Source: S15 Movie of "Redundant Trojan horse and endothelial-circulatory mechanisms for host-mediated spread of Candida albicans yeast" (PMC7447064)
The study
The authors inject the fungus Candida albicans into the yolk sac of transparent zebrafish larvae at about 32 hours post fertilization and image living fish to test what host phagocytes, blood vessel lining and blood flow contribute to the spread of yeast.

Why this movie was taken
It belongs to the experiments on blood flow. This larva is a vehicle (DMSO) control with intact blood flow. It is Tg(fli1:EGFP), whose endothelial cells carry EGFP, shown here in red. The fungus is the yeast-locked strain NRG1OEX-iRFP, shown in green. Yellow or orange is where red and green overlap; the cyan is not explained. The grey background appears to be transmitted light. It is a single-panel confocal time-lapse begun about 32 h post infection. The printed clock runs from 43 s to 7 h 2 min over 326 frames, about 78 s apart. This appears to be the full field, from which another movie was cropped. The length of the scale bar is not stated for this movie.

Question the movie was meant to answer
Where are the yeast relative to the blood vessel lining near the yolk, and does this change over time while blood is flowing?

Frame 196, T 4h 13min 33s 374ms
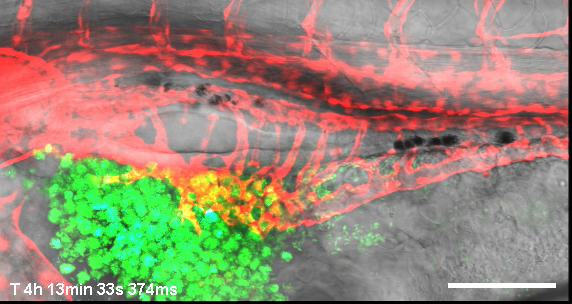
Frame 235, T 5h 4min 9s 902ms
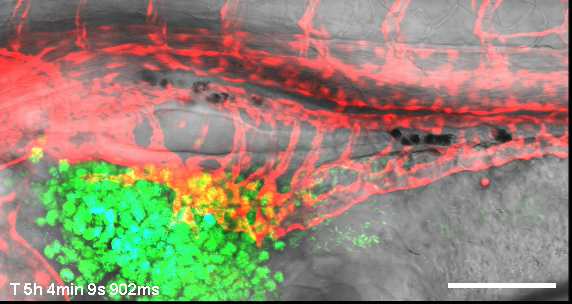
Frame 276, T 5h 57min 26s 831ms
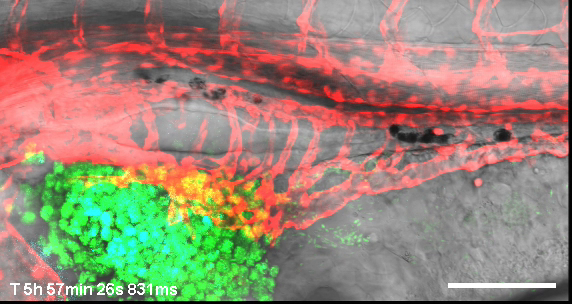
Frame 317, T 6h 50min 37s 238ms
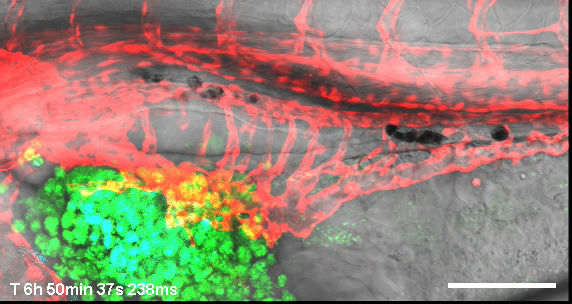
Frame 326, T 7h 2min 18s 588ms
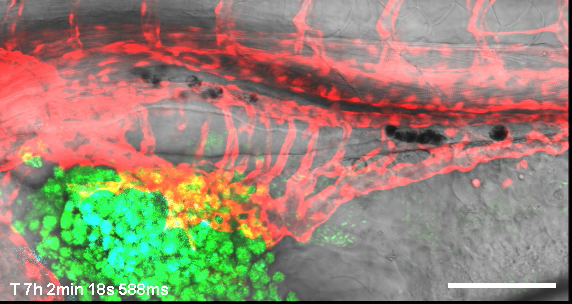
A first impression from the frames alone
A single yeast passes the wall line of a large vessel and is retained there. Seen in the closer viewing behind the notes: a fungal speck touches the outer wall at about 5 h 30 min, overlaps it, then lies on the vascular side from about 5 h 53 min to about 6 h 35 min before it is no longer found. Known: this strain is yeast-locked, and free particles in a flowing large vein would normally leave within one 78 s interval. Inference: retention for about 40 min suggests yeast in an endothelial cell or a wall-attached phagocyte. That would be a hypha-independent route across the lining, but superposition in depth is not excluded.

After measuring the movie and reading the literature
One yeast ends up inside a vessel's outline
In one living fish larva, one fungal cell touching the outside of a large vein ends up on the inner side of the vein's outline and stays there about 40 minutes, largely because the outline moves; the source paper already shows and discusses this event, and the images cannot say where in depth the yeast lies.

What could not be tested comes first: these files contain no depth, no lumen or flow marker and no phagocyte label for this fish. The claim rests on one yeast, one event and one larva. The one uptake test I could run went against uptake.

The large vein at the heart end of the yolk appears as a red endothelial line with packed yeast on its yolk side. At the bottom of S15, half hidden by the clock, a small fungal spot does what the first reader described. S14 is a clean crop of the same place and recording.

The spot rests on the outer face of the vein from about 5h18. At about 5h30 it resolves into two. One stays outside; the other enters the red band and from about 5h50 has the wall line on its outer side. It then barely moves until about 6h34, when it is lost two to three pixels from the image border. The observation is confirmed in this flat view.

Crossing is not established. The speck and wall edge first moved inward together by about 3.5 pixels. Then the edge came back 2.5 pixels while the speck moved about one. That return occurs along most of the wall in the crop, not only at the yeast. This is close to the reader's own refuting condition, although the speck did follow the wall inward and leave its partner. Elsewhere on the same wall a clump overlaps the red for about 19 minutes and returns to the yolk side, so overlap does not prove entry. Of eight overlap tracks at this wall, one is this event, one reverses, and six were not followed to an outcome.

Uptake by an endothelial cell would be supported by raised red around the yeast. Red is high during overlap, but afterwards the speck averages 98 against 129 and 123 for its surroundings, brighter in only 11 and 8 of 32 frames. The inner red limb that seemed to enclose it moves away. A non-red vacuole, an unlabelled phagocyte, adhesion to the inner face and a different depth all remain possible. That free yeast would be swept away is general knowledge; flow was not measured.

The source paper presents this exact event in Fig 5G, S14 and its Results, as movement through the endothelium and adherence, while admitting that the route cannot be deduced. S2 and S10 Figs do not show it. Uptake of yeast-phase Candida by cultured endothelium is known with serum proteins. What is left is measurement: the residence time, the wall shift and the partner left outside. They make the paper's "clearly" stronger than these images allow.

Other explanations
1) Uptake into, or enclosure between, endothelial cells. For: red is high at the speck for about 15 min (f57-68); the red band splits into two limbs at f50-60. Against: on the vascular side the speck is not redder than its surroundings (98 against 129 and 123); the inner limb moves on to x under 8 and, from f93, red just left of the speck (76-101) is like the vascular background (83-120), so enclosure is not sustained. A non-red vacuole is not excluded. About 15%.
2) Carried by an unlabelled phagocyte on or in the wall. For: nearby clumps move and reverse like carried cargo; the paper shows macrophages carrying yeast. Against: the speck is single and nearly still for 44 min; no phagocyte label in this fish. About 20%.
3) Yeast inside the vessel sticking to the inner face in flow (the authors' wording). For: retained. Against: no lumen marker or measured flow; the partner and the wall movement need no passage. About 15%.
4) Noise, compression or drift. Rejected: it is in two encoded files for about 50 frames; trunk drift is about 1 px over frames 249-275.

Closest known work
PMC7447064 (source, opened): same event, reading and stated ambiguity. Left over: only the measurements (about 44 min, wall shift, partner outside, no raised red at the speck).
PMC10100726 (opened, passages): Cryptococcus crossing brain vessels in zebrafish with labelled endothelium and macrophages, by phagocyte-linked and phagocyte-independent routes; opposite direction, other fungus.
PMC9295963 (opened, passages): yeast-phase C. albicans is poorly endocytosed by human endothelial cells in vitro without serum proteins, and a mutant that stays as yeast is taken up when coated with kininogen and vitronectin. Same idea of uptake without hyphae; cultured cells, not tissue to blood in a fish.

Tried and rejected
Enclosure between two endothelial limbs was my first choice; lowered after a check (speck not redder than surroundings) and because the inner limb does not stay beside it. Two brighter objects at x 8-12, y 207 and x 15, y 227 were followed first; the first returns to the yolk side, the second stays at the edge; neither is the reader's speck. No splice or large intensity jump in frames 241-326. Drift as cause of loss rejected; leaving over the image border not excluded. The wall-contact count (frames 196-326) gives 9 overlap tracks of at least 6 frames; I dropped one long overlap at the upper vein (start x 73, y 180). Some of the other 8 may be the same object in pieces, and rows 282-293 were masked for the clock.

